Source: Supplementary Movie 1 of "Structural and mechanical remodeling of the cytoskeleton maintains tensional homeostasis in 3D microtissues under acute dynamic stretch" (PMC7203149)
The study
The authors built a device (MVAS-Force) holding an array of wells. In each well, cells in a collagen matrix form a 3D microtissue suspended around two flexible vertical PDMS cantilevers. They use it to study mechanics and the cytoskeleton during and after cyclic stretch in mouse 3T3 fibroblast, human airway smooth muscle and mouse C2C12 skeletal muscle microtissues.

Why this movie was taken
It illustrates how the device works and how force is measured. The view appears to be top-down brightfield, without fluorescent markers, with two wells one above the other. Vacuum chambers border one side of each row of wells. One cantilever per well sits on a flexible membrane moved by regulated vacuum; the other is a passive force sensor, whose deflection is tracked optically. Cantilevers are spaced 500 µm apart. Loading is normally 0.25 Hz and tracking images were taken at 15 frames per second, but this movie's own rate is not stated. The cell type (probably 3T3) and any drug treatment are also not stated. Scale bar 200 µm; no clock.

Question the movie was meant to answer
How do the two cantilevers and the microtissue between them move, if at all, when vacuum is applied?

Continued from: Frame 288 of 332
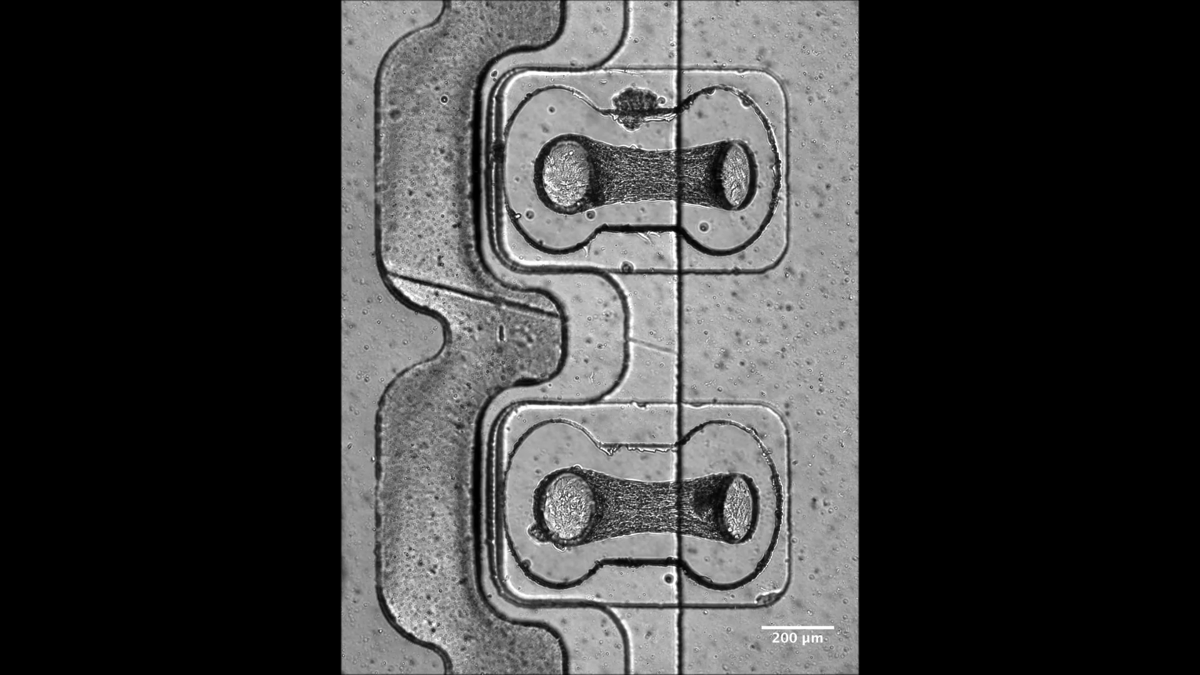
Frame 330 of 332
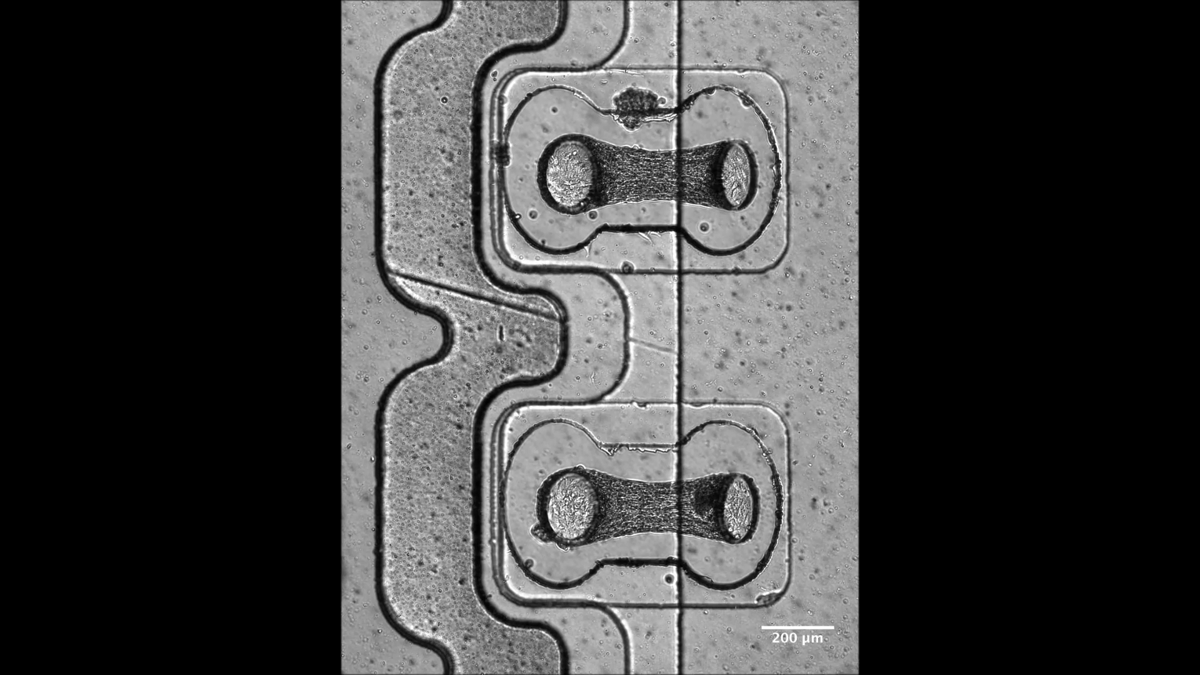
Both microtissues finish unloading from their third stretch, pass through their shortest length, and are at the threshold of a fourth. The driven cantilever tops move about 13 µm further from the vacuum chamber by about frame 315, 9 µm of it by frame 302. They then creep back 2–3 µm by frame 330 as the chamber wall becomes slightly shaded. Particles beside them shift almost as far, so the membrane again carries the posts.

The sensor tops spring outward by about 3 µm, reaching the same limit as in the earlier troughs by about frame 310, with tension below its starting level at nearly the starting length. They are then drawn inward by about 2 µm while the tissues change length by less than 1 µm, so tension is recovering. Resting actomyosin pull and passive viscoelastic recovery could both contribute.

By frame 330 both cantilevers are within about half a micrometre of their positions in frame 1. Three cycles thus show repeatable stretch, tension loss near peak and recovery, with no visible slack, tearing or lasting elongation. Which molecules relax and recover cannot be read from brightfield images.

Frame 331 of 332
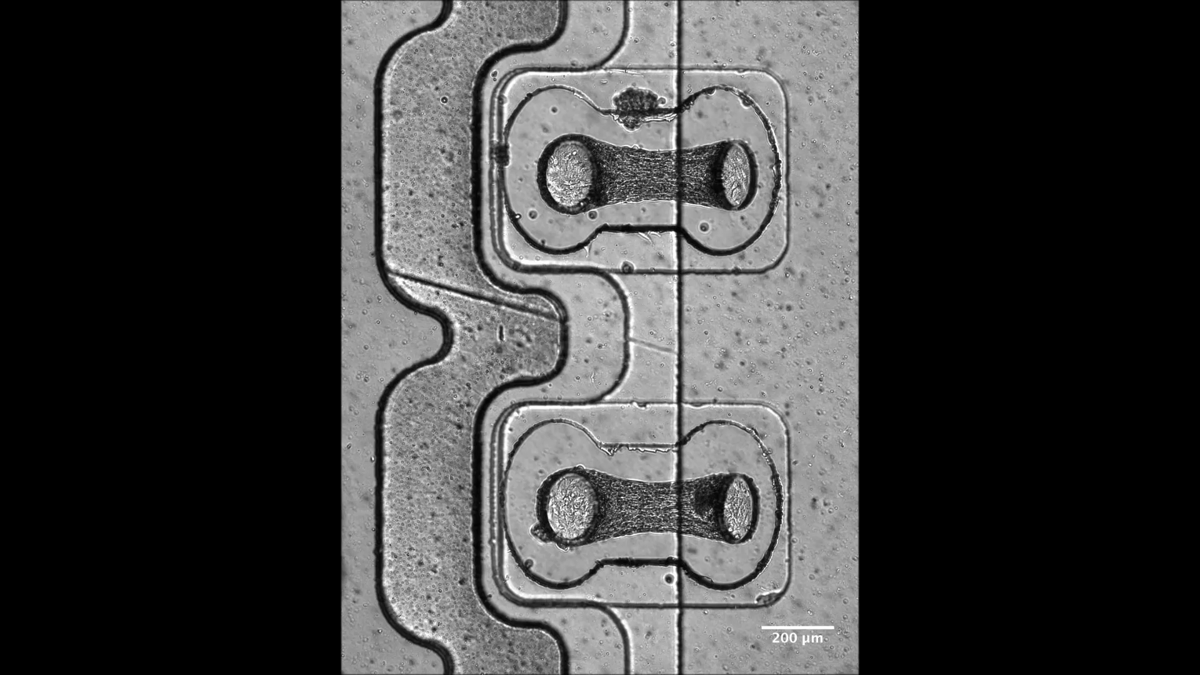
Both microtissues barely change, but the small movement fits the start of a fourth stretch. The driven cantilever tops move about half a micrometre toward the vacuum chamber and the sensor tops about a quarter of a micrometre the same way, while the chamber wall darkens slightly. These shifts are too small to see by eye or to interpret alone, yet they continue the slow inward drift since the trough near frame 315 and place the tissues almost exactly where they were in frame 1.

The bands stay straight and attached, with smooth waists. Resting actomyosin tension, acting through the aligned collagen, probably balances the bent cantilevers here, and is close to its level at the start of the movie. This near-match after three cycles argues against lasting loss of resting tension at this resolution, though slower actin remodelling or changes that appear over many more cycles would not show in one frame.

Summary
Contractile cells (probably 3T3 fibroblasts) and collagen form a band around two cantilevers in each well. Actomyosin, acting through adhesions to aligned collagen, probably holds the band under resting tension. Vacuum moves the membrane under one cantilever, stretching the tissue, which pulls the passive sensor inward.

Loading is under way from the first frames. Both tissues go through three stretches together, with the driven cantilevers peaking near frames 46–50, 153–160 and 262–265 and the tissues shortest near frames 102, 213 and 316. A fourth stretch is just beginning at the end. The cycle lasts roughly 110 frames; every third frame is a repeat and no movie rate is stated, so this cannot be converted to seconds. Peak lengthening is about 17–18 µm, or 4% of the cantilever spacing.

Chamber wall, membrane and driven cantilevers move in step, so the drive, rather than contraction, sets the rhythm. Both tissues stay attached and finish almost exactly at their starting geometry, without visible tearing, slippage or slack.

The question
Under vacuum, the driven cantilever moves toward its chamber by about 30 µm, the tissue lengthens by about 17–18 µm, and the sensor top moves the same way, inward toward the tissue, by about 12–13 µm. The well floor beside the sensor moves only about 3 µm, so most of the sensor's movement is real bending under tissue tension. All three reverse as vacuum eases. Frames 1, 43, 63 and 100 show this.

They do not reverse together. The sensor turns first and tissue length last, about 8 frames later, whereas the floor and chip around the wells move in phase with one another. At equal tissue length the sensor is bent much further during loading than during unloading. The movie therefore answers the question for both cantilevers and also shows hysteresis in the tissue. Absolute force is not shown, because sensor stiffness is not given.

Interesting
The sensors ease back while the tissues are still held near peak length, and at each trough they sit about 2.5 µm further out than at frame 1 although the tissues are back at their initial length. This looks like stress relaxation followed by a tension undershoot and recovery, as reported after step stretches in microtissues in this type of device [PMC7500532]. The lag is clear in both wells; whether actin, myosin or collagen causes it is a guess. Repeating the cycle after myosin inhibition, actin depolymerization or cell removal would separate these.

At equal length the first loading bends the sensors roughly 0.5–1 µm more than the second and third, which overlap, while peak bend does not change by more than about 2%. This could be slight softening or incomplete tension recovery after the first stretch, but the effect is small and what happened before the movie is unknown. More cycles after a long known rest would test it.

A dense patch persists beside the lower tissue's sensor through all cycles. That sensor bends less than the upper one (about 12 against 13 µm), though one pair cannot link the two. The patch may be clumped cells, thicker matrix or dying cells. Nuclear, actin, collagen and live/dead staining, with strain maps, would test it.

